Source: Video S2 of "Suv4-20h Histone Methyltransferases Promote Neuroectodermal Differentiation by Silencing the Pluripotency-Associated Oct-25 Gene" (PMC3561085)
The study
Suv4-20h1 and h2 are the enzymes that place di- and trimethyl marks on histone H4 lysine 20. The authors deplete them in frog embryos and also compare wild-type mouse ES cells with ES cells lacking both genes (double-knockout, also called double-null), asking how the cells differentiate.

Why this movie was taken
It shows double-null mouse ES cells at day 14 of in vitro differentiation. Cells were aggregated into embryoid bodies, by a protocol that favours mesendoderm, and later replated. A companion movie shows wild-type cells at the same day. There is one panel; no fluorescent marker or stain is mentioned, and bright and dark areas are just the appearance of the culture under the illumination used. Which of the two double-null lines (B4-2 or B7-1) is shown, the imaging mode, frame interval and scale are not stated, and no clock or scale bar is visible in the frames supplied.

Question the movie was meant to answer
At this stage, does any part of the culture move on its own, and if so, where and in what pattern?

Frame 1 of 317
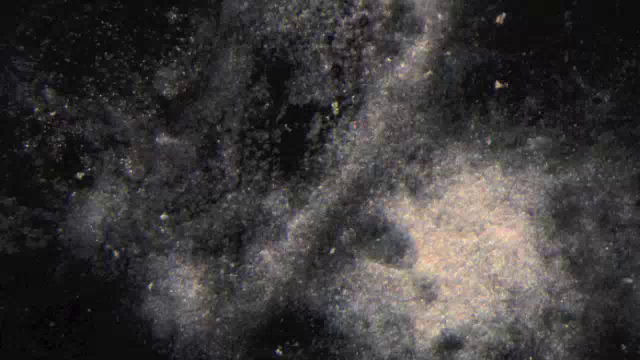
These double-null ES cells have grown out of replated embryoid bodies into an uneven, multilayered tissue. The densest, most light-scattering mound is probably the thick core of an embryoid body or a heaped outgrowth. A thinner ridge runs beside it, granular, sparser sheets spread beyond, and the darkest areas are probably thin or cell-poor. A smooth dark pocket indents the mound's edge, with smaller ones nearby. These could be cavities, folds or thinner tissue, and the frame alone cannot say which.

In wild-type embryoid bodies, mesendoderm-favouring conditions commonly yield cardiomyocytes by this age. Such cells depolarise spontaneously, calcium enters and triggers further release from internal stores, and sarcomeres shorten. Gap junctions spread the excitation, so a coupled patch beats together and tugs on its passive neighbours.

Suv4-20h enzymes normally convert H4K20me1 to the di- and trimethyl states, which are linked to chromatin compaction and repression. The movie tests whether cells lacking both enzymes can still build working contractile tissue, with rhythmic movement as the readout. For now the culture is attached and structurally heterogeneous. Cell types cannot be identified without markers, and one still frame cannot show whether anything contracts; the mound and its pocket edges offer good landmarks for detecting displacement.

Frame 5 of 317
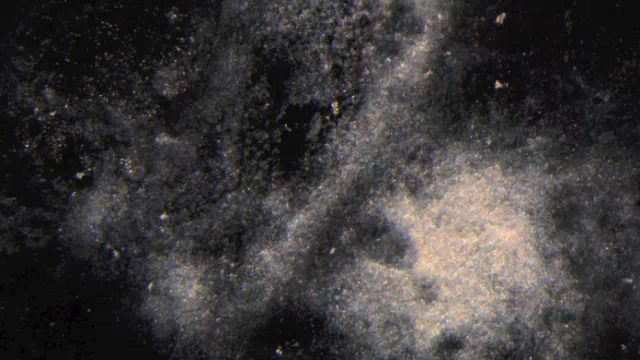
The double-null culture stays mechanically quiet over these few frames. The mound, its smooth pocket, the neighbouring ridge and the small refractile granules in the thinner sheets all hold their positions relative to one another, so no patch visibly shortens or drags on its surroundings. The slightly crisper grain in the last frame appears throughout the tissue without displacement, which fits a change in image encoding rather than cell activity.

This stillness does not yet tell us whether the cells can contract. The first four frames are near-repeats of one image, so they sample very little of the tissue's behaviour. In beating cardiomyocyte patches, each contraction is also followed by a relaxed phase in which calcium is pumped back into stores and the tissue rests until pacemaker-like cells fire again; in the wild-type companion culture one full cycle takes about 45 frames. So short a stretch could fall within such a pause. It could equally reflect tissue with no working contractile cells, or contractions too weak or too deep to shift the surface. A longer run without movement would be needed to separate these.

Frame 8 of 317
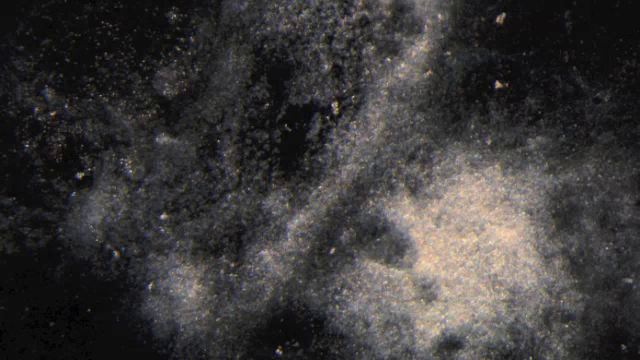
The double-null tissue remains mechanically at rest. The rim of the mound's pocket, the smaller pocket beside it and the granules around them keep their spacing, so no cells are shortening enough to pull the surface inward or stretch the neighbouring sheet. The slight change in fine grain across the mound has no shared direction and moves no boundary, so it does not count as a twitch.

The quiet stretch is only a little longer, because the recording repeats images and holds just two different ones here. It is still a small part of a single cycle as the wild-type companion culture beats, about 45 frames. A pause between beats therefore remains as likely as tissue that cannot contract, and whether loss of both Suv4-20h enzymes has affected contractile differentiation cannot be judged yet.

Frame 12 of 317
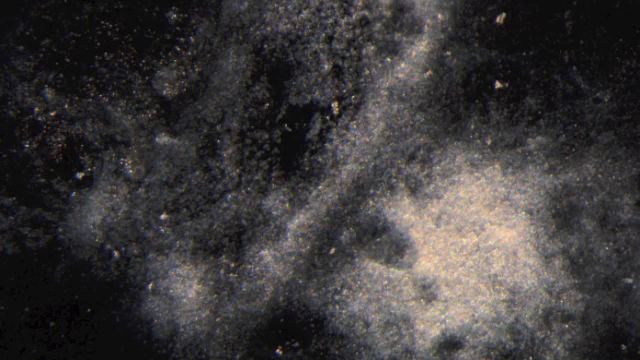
The double-null culture is still at rest, now including the thin outgrowth far from the mound. There, refractile granules, which could be dead cells, debris or dense vesicles, keep their spacing around the small hazy swelling beside them, and the mound's pocket rim has not shifted either. The sharper grain in the latest frame comes without displacement, so it is best read as an encoding change.

This stillness carries some spatial information. In coupled cardiac tissue, a beating patch drags attached passive cells along with it, so even a hidden contractile focus could betray itself by tugging loosely spread neighbours. No such pull reaches the thin sheet or the mound's edge in the sampled frames. That makes a strong, sustained contraction here unlikely over this interval, but a weak or infrequent beat remains possible, and the effect of losing both enzymes stays undecided.

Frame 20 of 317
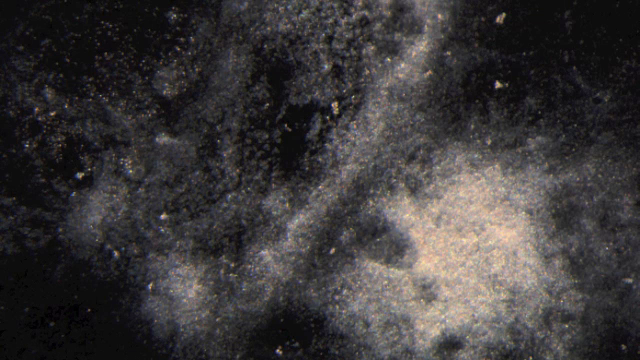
The double-null tissue stays mechanically at rest. Across the mound, the fine surface creases and the pocket's rim keep their spacing, and the ridge and outlying granules hold position too. No group of cells is visibly shortening, and none is being stretched by a contracting neighbour. The faint grain changes within the mound have no common direction and shift no boundary.

How much this means depends on the pace expected. Purified cardiomyocytes from mouse ES cells beat about 43 times a minute in one study [PMC4575154], and the main beating patch in the wild-type companion movie contracts about once every 45 frames. If both films run at about 30 frames per second, which is a guess, that is about 40 beats a minute, a good match. The double-null culture has so far been watched for less than half of one such cycle, so a pacemaker could still be between firings. The effect of losing both enzymes on contractile differentiation remains open.

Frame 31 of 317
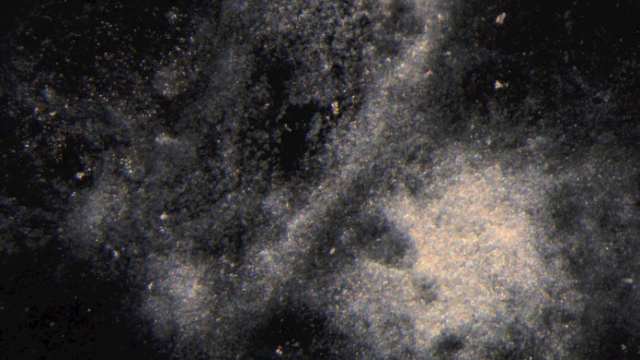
The double-null tissue still shows no contraction. The pocket's curved rim, the small dip below it and the creases across the mound keep their spacing throughout, and neither the ridge nor the granules in the thinner sheets are pulled. The faint flicker in the mound's grain moves no boundary.

This stretch does narrow one loophole. Each beat in the wild-type companion culture keeps the tissue shortened for about 14 frames, as calcium binds troponin and is then pumped back into stores; at video rate, still a guess, that is nearly half a second. A beat of that kind could not slip between views here, even though many frames repeat the one before. A long pause between beats, very weak or deep contraction, or an absence of working cardiomyocytes all remain possible. Stillness alone cannot tie any of these to the loss of both enzymes.

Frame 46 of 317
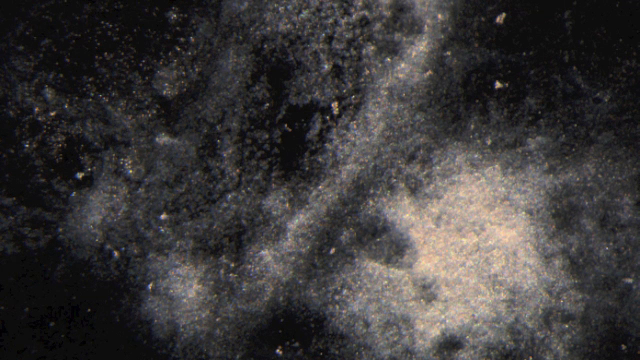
The double-null tissue stays mechanically at rest. The curved rim of the pocket, the smaller dip beside it and the creases on the mound return no displacement through this stretch, and the ridge and scattered granules beyond are not tugged. The mound's slight grain flicker remains directionless.

The rest is now long enough to matter if this is video rate, still a guess: about one and a half seconds would have passed, and a patch firing once a second or faster should usually have beaten by now. Slow or irregular pacemaking is still possible, as mouse ES-derived patches can pause for seconds.

If the tissue proves truly non-contractile, the fault could lie at several steps: cells may not have left pluripotency, formed cardiac mesoderm, or assembled working sarcomeres and calcium handling. It could also simply be a field without cardiomyocytes. Stillness cannot distinguish these.

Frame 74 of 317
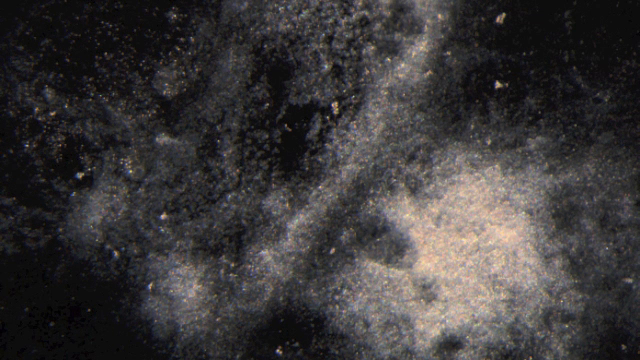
The double-null tissue still does not contract. The mound's pocket rim, the dip below it and the surface creases keep the same positions throughout, and the ridge and outlying granules stay put. There is also no gradual creep, so no slow, sustained shortening is building up, as smooth-muscle-like or myofibroblast-like cells might produce.

No single twitch interrupts the run either. By this frame the main beating patch of the wild-type companion culture has already contracted twice, each time for about 14 frames. The double-null run would be about two and a half seconds if this is video rate (still a guess). Strong beating at a wild-type pace is therefore increasingly unlikely in this field, while rare, weak or deep contractions remain possible. The cells have nonetheless built a thick, attached outgrowth, so stillness here does not mean a general failure to grow or adhere. Whether cardiac cells are missing or merely silent would need markers or calcium imaging.

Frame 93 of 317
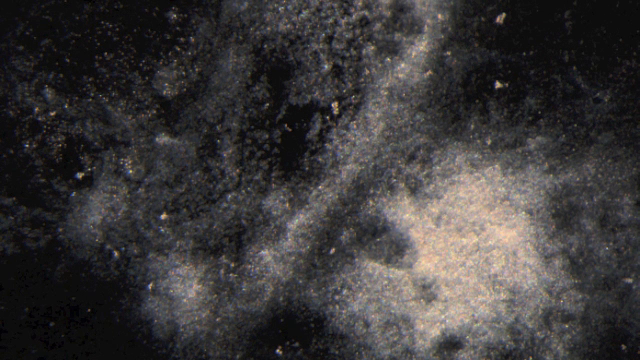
The double-null tissue remains mechanically at rest. The mound's pocket rim, the dip below it and the creases across its surface hold their spacing, and neither the ridge nor the thin outgrowth is pulled, so no group of cells shortens visibly.

The culture has now been viewed at several different spacings, here about every three frames. A regular beat is therefore unlikely to have hidden by falling in step with the sampling, which strengthens the case against steady, strong beating in this field. Rare, weak or deep contractions are still not excluded.

If this is video rate (still a guess), only about three to four seconds have passed. Cells usually crawl, divide and remodel tissue over minutes to hours, so this stillness says nothing about whether they are alive or motile. It bears only on fast contraction, and does not show whether losing both enzymes is the cause.

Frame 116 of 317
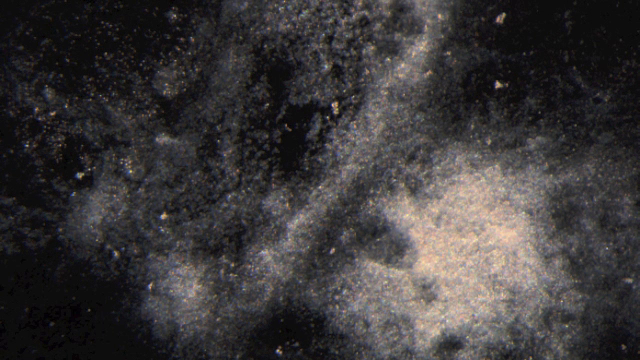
The double-null tissue remains mechanically at rest, now through more than a third of the movie. The rim of the mound's pocket, the dip below it and the creases on the mound keep their spacing, and the ridge and outlying granules are not pulled. No group of cells shortens visibly, not even in a single twitch, and no slow drift builds up.

Over the same number of frames the main patch in the wild-type companion culture beats three times, so the longer rest further weakens the case for a regularly beating patch here. What the stillness reports is only the final mechanical output. Cells could in principle still fire action potentials or release calcium without visible movement, if their sarcomeres were immature or too few cells were coupled to shift so thick a tissue. Equally, no cardiac cells may be present in this field. Nothing in the frames favours one of these explanations, so the link to losing both enzymes still needs replicate fields and markers as well as the wild-type comparison.

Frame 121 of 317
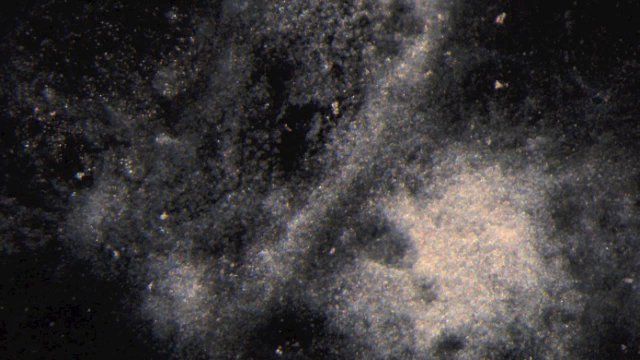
The double-null tissue remains mechanically at rest. The creases on the mound, the pocket's rim and the dip below it keep their spacing, and neither the ridge nor the outlying granules are pulled, so no cells visibly shorten and no neighbours are stretched. The mound's grain changes slightly without moving any boundary.

This short stretch was seen at least every second frame, so at video rate (still a guess) an ordinary visible twitch lasting one to a few tenths of a second should not have slipped between views. It adds only a fraction of a second to the quiet run, however, so it barely changes the case against regular beating. Rare, weak or deep contractions, and a field without working cardiomyocytes, remain possible, and the frames cannot say whether losing both enzymes is responsible.

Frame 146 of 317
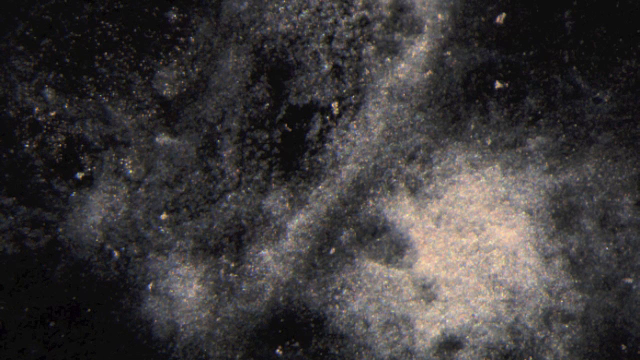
The double-null tissue still shows no contraction, now through almost half the movie. The creases on the mound, the rim of its pocket and the dip below it keep their spacing, and neither the ridge nor the outlying granules are tugged. Neither a single twitch nor a slow sustained pull appears anywhere in this stretch.

The added time bears mainly on intermittent activity. Some ES-derived cardiomyocyte patches beat in bursts separated by silent periods of several seconds or longer. At video rate (still a guess), about five seconds have passed, so such a pause remains possible, though steady beating is now improbable in this field. Absent or immature cardiac cells would look the same, and the frames do not link the stillness to losing both enzymes.

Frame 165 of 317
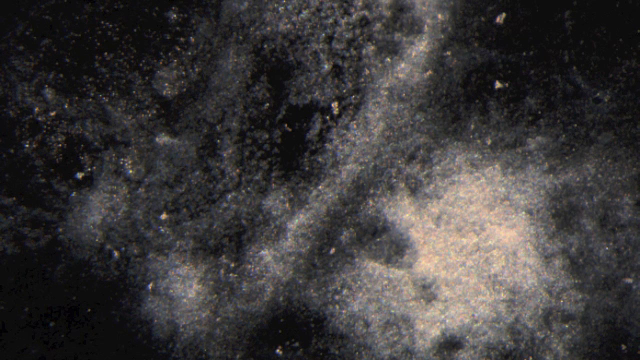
The double-null tissue remains mechanically at rest past the midpoint of the movie. This time the outlying parts are the most informative. The small hazy swelling in the thin outgrowth and the denser secondary mound near it hold their distance from each other, and the refractile granules around them are not pulled. The main mound's pocket and the ridge stay put too.

In ES-derived cultures, beating foci can be small and scattered, each driven by its own pacemaker-like cells, so a silent main mound would not rule out a separate beating patch. The wild-type companion culture shows exactly this: a patch in thinner tissue off to one side of its mound beats at its own, slower rhythm, out of step with the main one. The double-null secondary thickenings show no such independent activity, not even one twitch, so regular visible beating in any of them is unlikely. Whether they contain silent cardiac cells or none at all, and whether losing both enzymes is the reason, remains unresolved.

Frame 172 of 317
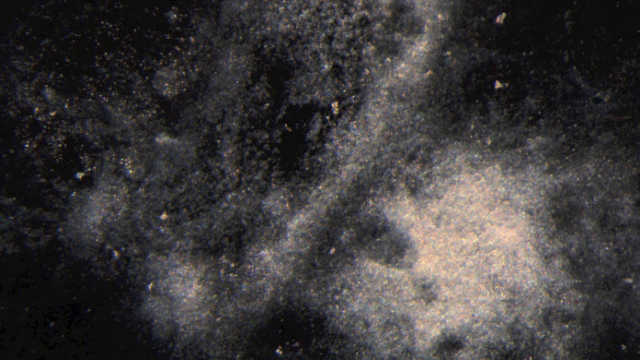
The double-null tissue remains mechanically at rest. The mound's pocket keeps its outline, including the faint strand crossing its floor, and the dip below it, the surface creases and the ridge hold their spacing. No cells visibly shorten, and the slight softening of grain across the mound moves no boundary.

The pocket is a sensitive place to look. Cells shortening in the surrounding mound would be expected to narrow, widen or skew it, unless they pulled evenly or lay too deep. Views here are one to three frames apart, so at video rate (still a guess) an ordinary visible twitch would probably have been caught. The interval is only a fraction of a second, however, so it adds little to the case against regular beating. Rare or very weak contraction, silent cardiac cells, or none in this field all remain possible, and stillness alone does not implicate loss of both enzymes.

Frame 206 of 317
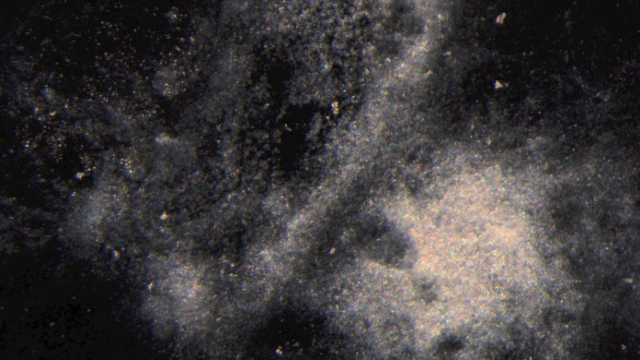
The double-null tissue remains mechanically at rest, now through about two-thirds of the movie. The main pocket keeps its curved rim and width, the dip below it stays the same distance away, and the ridge and outlying granules are not pulled. No cells visibly shorten, even once, and the mound shows no net creep from start to end of this stretch.

At video rate (still a guess), the quiet run is now nearly seven seconds, over which the main patch of the wild-type companion culture contracts five times. Any pacemaker here would have to be slow, in a long pause, or driving too little muscle to move the surface. Firm attachment and passive matrix could also damp a small contractile focus. The frames do not separate these from an absence of cardiomyocytes, or show that losing both enzymes is the cause.

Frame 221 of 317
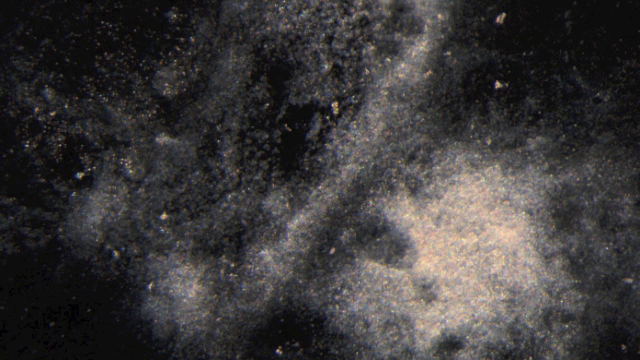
The double-null tissue remains mechanically at rest. The mound's far flank, on the side away from the pocket, thins gradually into the surrounding sheet, and here the angular creases on its surface, the darker patch at its margin and the isolated refractile clump beyond all keep their spacing. The pocket and ridge are equally still.

This flank is a useful strain gauge. If cells inside the mound shortened, the thin sheet attached to it would probably be stretched or drawn inward, and neither happens. Pocket and flank together show no pull on either side of the mound, which makes a strong contractile focus within it less likely.

No brief twitch crosses the flank at any point in this stretch. Long pauses, contractions too small or deep to see, silent cardiac cells or none at all remain possible, and stillness alone does not implicate loss of both enzymes.

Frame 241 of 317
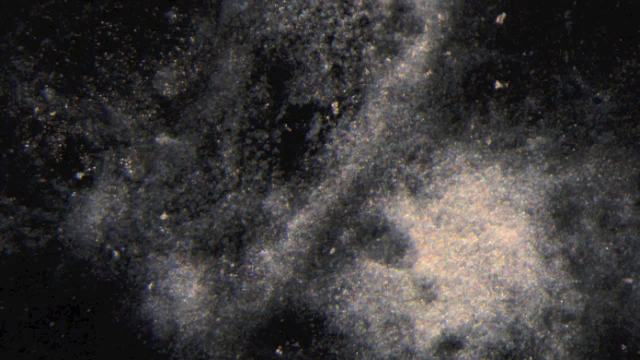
The double-null tissue remains mechanically at rest, now through about three-quarters of the movie. The mound's pocket, the dip below it and the surface creases keep their spacing. The cobbled sheet across the ridge is equally still, and the dark, probably cell-poor gaps within it keep their outlines. Cells bordering such gaps have fewer neighbours to hold them, so a contracting patch nearby would be expected to widen, narrow or shift the gaps, and none of this happens.

Views are three to four frames apart, so at video rate (still a guess) the quiet run is about eight seconds and most ordinary visible twitches in this stretch would have been caught. Steady, visible beating is therefore very unlikely in this field. Long pauses, silent or immature cardiac cells, or none at all remain possible, and one field cannot show that losing both enzymes is the cause.

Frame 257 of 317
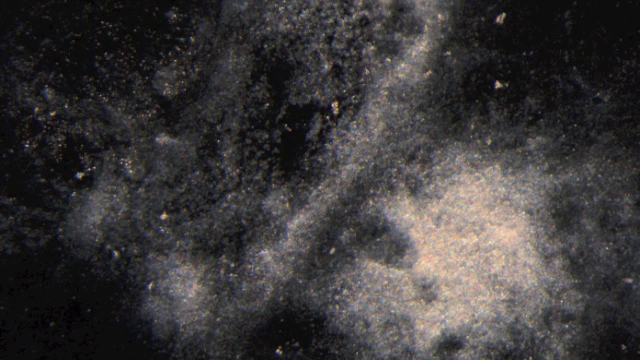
The double-null tissue remains mechanically at rest, now through about four-fifths of the movie. Where the mound slopes into the thin, sparse outgrowth on the side away from the pocket, its surface creases, the refractile clump beyond it and the small dark spot farther out keep their spacing. The pocket and ridge are just as still, so no cells visibly shorten and no neighbours are stretched.

With views two to five frames apart, this stretch adds only about half a second at video rate (still a guess), bringing the quiet run to roughly eight and a half seconds. It extends the case against steady, visible beating without changing it. Very small twitches could also be lost, because video compression can hold faint texture in place. Long pauses, silent or immature cardiac cells, or none in this field all remain possible, and the stillness alone cannot be assigned to loss of both enzymes.

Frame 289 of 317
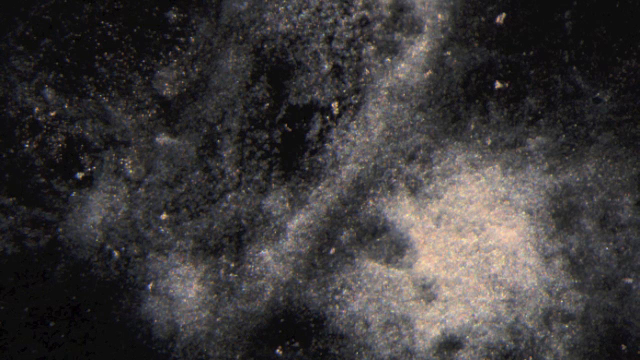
The double-null tissue remains mechanically at rest, now through about nine-tenths of the movie. On the mound's far flank, the creases, the darker patch at its margin and the refractile clumps beyond keep their spacing, and the pocket and ridge do not move. The small dark spot in the thin outgrowth looks slightly crisper but stays in place, so it is not evidence of cells pulling.

Not even a lone twitch appears in this stretch. At video rate (still a guess), the quiet run is now between nine and ten seconds. That makes regular visible beating very unlikely here, and a pause between bursts would have to be fairly long. The wild-type companion culture, filmed at the same day, beats throughout a recording of the same number of frames. The double-null tissue behaves as if it has no effective contractile patch, but cardiomyocytes could still be absent, immature or electrically silent. Attributing this to loss of both enzymes needs replicate fields and cardiac markers.

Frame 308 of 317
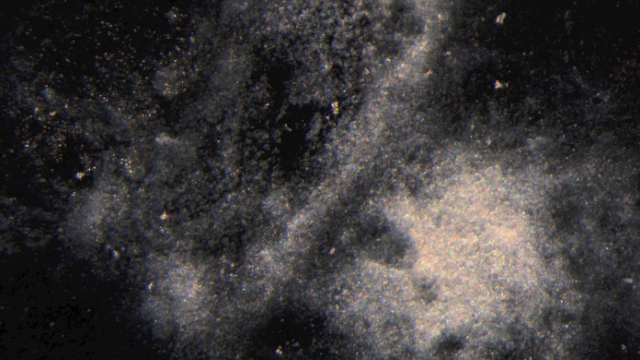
The double-null tissue remains mechanically at rest almost to the end of the movie. In the outlying growth, the hazy swelling, the denser secondary mound and the refractile clumps between them keep their spacing. The main mound's pocket and the ridge are just as still, so no cells visibly shorten in either the thick or the thin regions. Faint texture comes and goes in the nearly cell-free area, but this is compression flicker, not motility.

Views are three to four frames apart, and at video rate (still a guess) the quiet run is about ten seconds. For this field, the movie's question is nearly answered: no part shows spontaneous, patterned movement. One possible cause, which is a guess, is that without H4K20me2/3 some genes are not properly silenced, so fewer cells complete cardiac differentiation. Silent or immature cardiomyocytes, a long pause or simply an unproductive field would look the same.

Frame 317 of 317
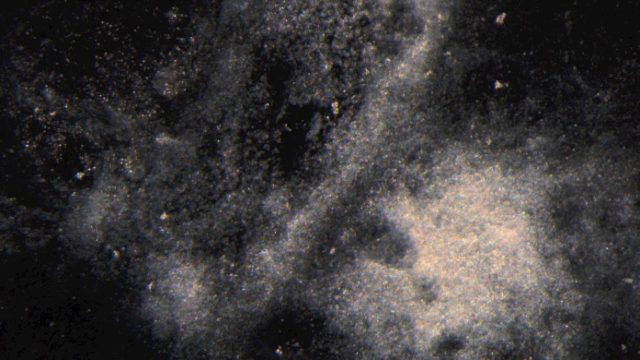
The double-null tissue ends the movie as it began, mechanically at rest. The mound's pocket, the dip below it and the surface creases keep their spacing to the last frame, and the ridge and outlying granules are not pulled, so no cells visibly shorten.

For this field, the movie's question is answered: no region moves on its own at any point in the recording, about ten and a half seconds at video rate (still a guess). The wild-type companion culture, at the same day and over nearly the same number of frames, beats seven times in its main patch and six times in a separate side patch. The quiet here is therefore not what the recording method alone would give, although a pause longer than the film or a contraction too small to see is still possible.

The cells have built thick, attached tissue, so what is missing is visible contraction rather than growth or adhesion. Other work reports that ES cells lacking both enzymes misexpress lineage genes and differentiate late [PMC9102147], so delayed or diverted cardiac differentiation is a reasonable guess. Pluripotency, mesoderm and sarcomere markers, and counts of beating wild-type and double-null cultures, would test it against immature or silent cardiomyocytes.

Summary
In wild-type embryoid-body cultures, mesendoderm can form cardiomyocytes that fire spontaneously, release calcium, shorten their sarcomeres and pass excitation through gap junctions, so a coupled patch beats and tugs its neighbours. The movie tests for that mechanical output in cells lacking both Suv4-20h enzymes.

At frame 1 the double-null cells already form a thick mound with smooth-edged pockets, an adjoining ridge, secondary thickenings and a sparse, granular outgrowth. From frame 1 to 317 these structures keep their positions. No cells visibly shorten, no neighbours are stretched and no slow pull accumulates; fine-grain flicker moves no boundary and is probably compression. The recording may last about 10 seconds if it is video rate, a guess because the interval is unstated. The guess fits the wild-type companion movie, whose main patch would then beat about 40 times a minute, close to the 43 reported for mouse ES-derived cardiomyocytes [PMC4575154]. That is long enough to expose regular beating but too short to judge migration, division or survival. The cells have therefore built attached, multilayered tissue without visible contractile activity in this field.

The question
No part of this double-null culture visibly moves on its own, so there is no pattern of movement to describe. This holds for every frame, with no isolated twitch anywhere between frames 1 and 317: the mound, ridge and secondary thickenings stay in place and the pocket keeps its area to within about 2%.

The wild-type companion at the same day shows what was being looked for. Its main beating patch contracts seven times (around frames 22, 65, 104, 153, 201, 244 and 291), each time for about 14 frames, and moves in step with a patch at the edge of the field. A second patch off to the side of the mound contracts six times at its own rhythm. A patch-sized displacement about one-seventh as large as the wild-type beat, and at that rhythm, would have been detectable in the double-null tissue, and none was present. For this field the answer is therefore clear on steady, visible beating.

The movie only partly answers the wider question. A pause longer than the film and very weak or deep contractions remain possible. One field per genotype cannot show whether cardiomyocytes are absent, immature or silent, or that enzyme loss is the cause; that needs replicate cultures, both double-null lines, an enzyme rescue and markers. Delayed differentiation, reported in other work on double-knockout ES cells [PMC9102147], is a candidate explanation that these frames do not test.

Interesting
1. The mound contains several smooth-edged darker pockets, the largest crossed by a faint strand. They could be fluid-filled cysts lined by epithelium, which would suggest that some differentiation proceeds, or merely folds or thin tissue. Confidence is low. Optical sections with laminin, E-cadherin and endoderm markers would test this.

2. Tissue thickness is very uneven, with a mound, ridge and secondary thickenings beside sparse sheets. In the wild-type companion, the visible beating lies in thinner tissue beside the densest mound rather than in the mound itself, although the glare of that mound could hide movement there. The double-null ridge and sheets are comparable places, and they are still. Whether the thick parts are embryoid-body cores or persistent pluripotent cells that keep growing is unknown. Oct4, Nanog, Brachyury and proliferation staining, compared with wild type, would separate these.

3. Refractile granules are scattered through the thin outgrowth, and the cobbled sheet has cell-poor gaps. Double-null cells might be dying or adhering poorly there, although debris and uneven plating are equally plausible, and the wild-type culture has many refractile granules too. Confidence is low. Cleaved-caspase-3 or a viability dye, DNA-damage markers and imaging over hours would test it, ideally with an enzyme-rescue line.

